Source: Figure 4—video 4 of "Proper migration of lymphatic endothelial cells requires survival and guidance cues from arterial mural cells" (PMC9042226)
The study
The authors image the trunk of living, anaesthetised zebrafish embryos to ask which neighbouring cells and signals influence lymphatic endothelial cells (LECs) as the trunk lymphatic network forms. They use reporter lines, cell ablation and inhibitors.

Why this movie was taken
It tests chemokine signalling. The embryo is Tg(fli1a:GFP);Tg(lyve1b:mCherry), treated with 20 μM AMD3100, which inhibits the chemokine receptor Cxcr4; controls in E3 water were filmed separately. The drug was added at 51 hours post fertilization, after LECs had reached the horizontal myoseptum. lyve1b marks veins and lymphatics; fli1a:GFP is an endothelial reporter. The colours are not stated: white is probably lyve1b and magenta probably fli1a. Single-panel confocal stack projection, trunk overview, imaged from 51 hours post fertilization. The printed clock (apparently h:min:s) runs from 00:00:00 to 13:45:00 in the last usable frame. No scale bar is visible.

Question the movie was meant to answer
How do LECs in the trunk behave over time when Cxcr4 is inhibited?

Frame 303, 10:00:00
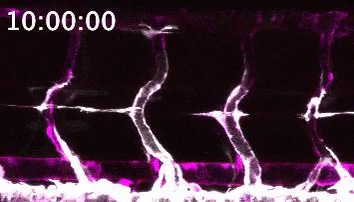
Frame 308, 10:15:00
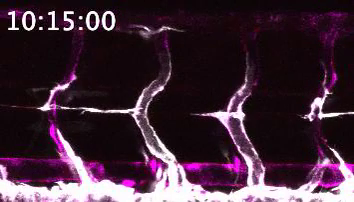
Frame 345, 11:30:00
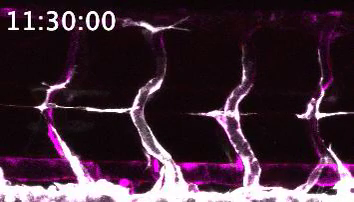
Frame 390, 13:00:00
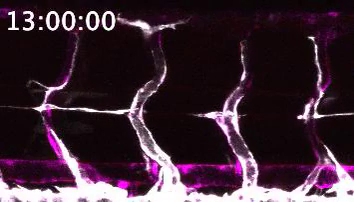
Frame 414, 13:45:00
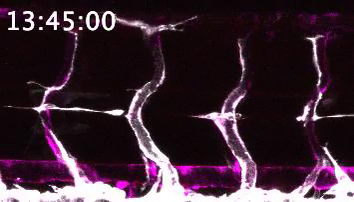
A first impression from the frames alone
Dorsal growth resumes on both arteries at almost the same time. Seen: the first artery's process creeps until about 11:30, then grows fast from 11:45. The last vessel's process holds its height from 11:00 and resumes by about 12:00. Inference: near-synchronous release in separate segments suggests a shared trigger, such as loss of drug activity, a developmental switch in guidance cues, or a whole-embryo physiological change, rather than independent decisions. If the inhibitor is wearing off, late growth says little about whether Cxcr4 is needed.

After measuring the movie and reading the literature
Two lymphatic sprouts climb late, not in step
In one zebrafish embryo given a Cxcr4 blocker, two lymphatic sprouts grew upward at the same moment near 12 h, but one had begun its main climb one to two hours before the other, and an untreated embryo shows the same slow-then-fast climb, so this overlap is no evidence that the drug wore off.

Lymphatic cells leave the horizontal myoseptum and climb along arteries to the roof of the trunk. The first reader saw two climbing processes in a Cxcr4-inhibited embryo advance together near 12 h and inferred a shared release, perhaps loss of drug. The tests that would settle the cause, renewed drug, mutants and many embryos, cannot be run here.

What is seen: 2 of 2 sprouts in one embryo do advance from 11.75 to 12.25 h, and drift is small. But 0 of 2 begin their main climb then. The first artery's sprout creeps from about 7 h and speeds up at 11.4-11.5 h, from 4-5 to 19-23 px/h. The last artery's sprout begins its main run at 9.5-10 h, reaches row 46 at 11 h, pauses 45 min, and only covers the last 13 px near 12 h. The overlap is one sprout's main run with the other's last step.

Against my reading, the lag shrinks to 1 h at half-climb and 1.25 h at three quarters, so the sprouts are loosely close in time. In the untreated control, two sprouts may also accelerate together: the clear one at 6.1-6.25 h, the faint one near 6 h at two thresholds but at 7.25 h at a third. A loose embryo-wide cue is therefore not excluded.

That control also shows why drug loss is not needed: 1 of 2 sprouts clearly, and the other probably, climbs slowly and then fast without drug, at similar fast speed. A second drugged embryo, with a different reporter, extends gradually by about 10 um over some 11 h without a surge, but its tip segmentation failed at several times. In a DMSO embryo, by eye only, one sprout reaches the roof hours before another.

My reading, inferred, is separate schedules with no demonstrated common trigger. Mural-cell contact, which the paper links to twofold faster migration, is a possible local cause but is unlabelled here.

The paper already shows the first sprout's late climb in Figure 4B and plots individual drugged tracks in Figure 4C. Figure 5 supplement 2 also shows a sprout at the roof under drug at 3 dpf. Passages read do not discuss timing between segments. My searches found no report of synchronous resumption.

One lead remains: drug may delay the fast run more than slow it. It rests on two sprouts per condition in one embryo each, and stage differences could explain it. Measuring switch times in the paper's existing 10 drugged and 6 control embryos would test it.

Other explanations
1. Loss of AMD3100 activity. For: both drugged sprouts (2 of 2, 1 embryo) run late, after 9.5 h. Against: in Fig 4 video 8 (1 sprout) the tip goes from about row 212 to 190 over some 11 h at the loosest threshold, about 10 um by its bar, gradually and with no surge; but the segmentation failed at several timepoints and at stricter thresholds, so this is weak. The bath was 3 ml, 51 to 72 hpf, no refresh described. Never tested directly. About 0.1.
2. A loose whole-embryo developmental cue. For: two control sprouts change near 6 h at two thresholds; drugged sprouts pass half-climb only 1 h apart. Against: drugged onsets 1.5-2 h apart; the third vessel's process is lost at about 3.25 h and regrows on its own course; by eye in the DMSO embryo one sprout reaches the roof by about 5 h while another stays low beyond 13 h. About 0.15.
3. Drift, focus, display or splicing. Against: small smooth drift, sprouts end as T shapes at the roof. Low-threshold V4 onset was affected by artery signal and has been corrected. About 0.03 for the growth itself.

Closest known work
PMC9042226 (source, opened; nearest): same movie, late climb shown and tracks plotted; twofold faster LEC migration with mural-cell contact. Left as new: only the unreported timing between segments, which does not support a shared release. PMC7264274 (opened): precursors pool transiently at the myoseptum before later migration; local fibroblasts express cxcl12a, vegfc and ccbe1; nothing on dorsal climb timing under AMD3100 in passages read. PMC6397306 (opened): modelling paper whose background describes exit from the myoseptum after 48 hpf; no speeds or synchrony in passages read. PMC8205915: seen in search listing only. Cha et al. 2012 was not found by my searches and is known here only through the source's citations.

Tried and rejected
Connected-object tip tracker failed on V1; replaced by row-maximum kymographs checked against image sheets. First V4 corridor caught artery signal near row 75; narrowed. At the high threshold V4 breaks up at 11.25-11.5 h, because the thin process dims, so the pause rests on the two lower thresholds and images. Control V1 after about 8.5 h and V1 above row 33 discarded because of the printed clock. V4's quarter-climb time discarded, as its thick base already stood there. Video 8 automatic tip jumps at strict thresholds. Video 10 kymographs contaminated by bright vessel and muscle. Third-vessel and roof-branch kymographs show no clear common event at 11.5-12 h. No chance model was run: two sprouts are too few.

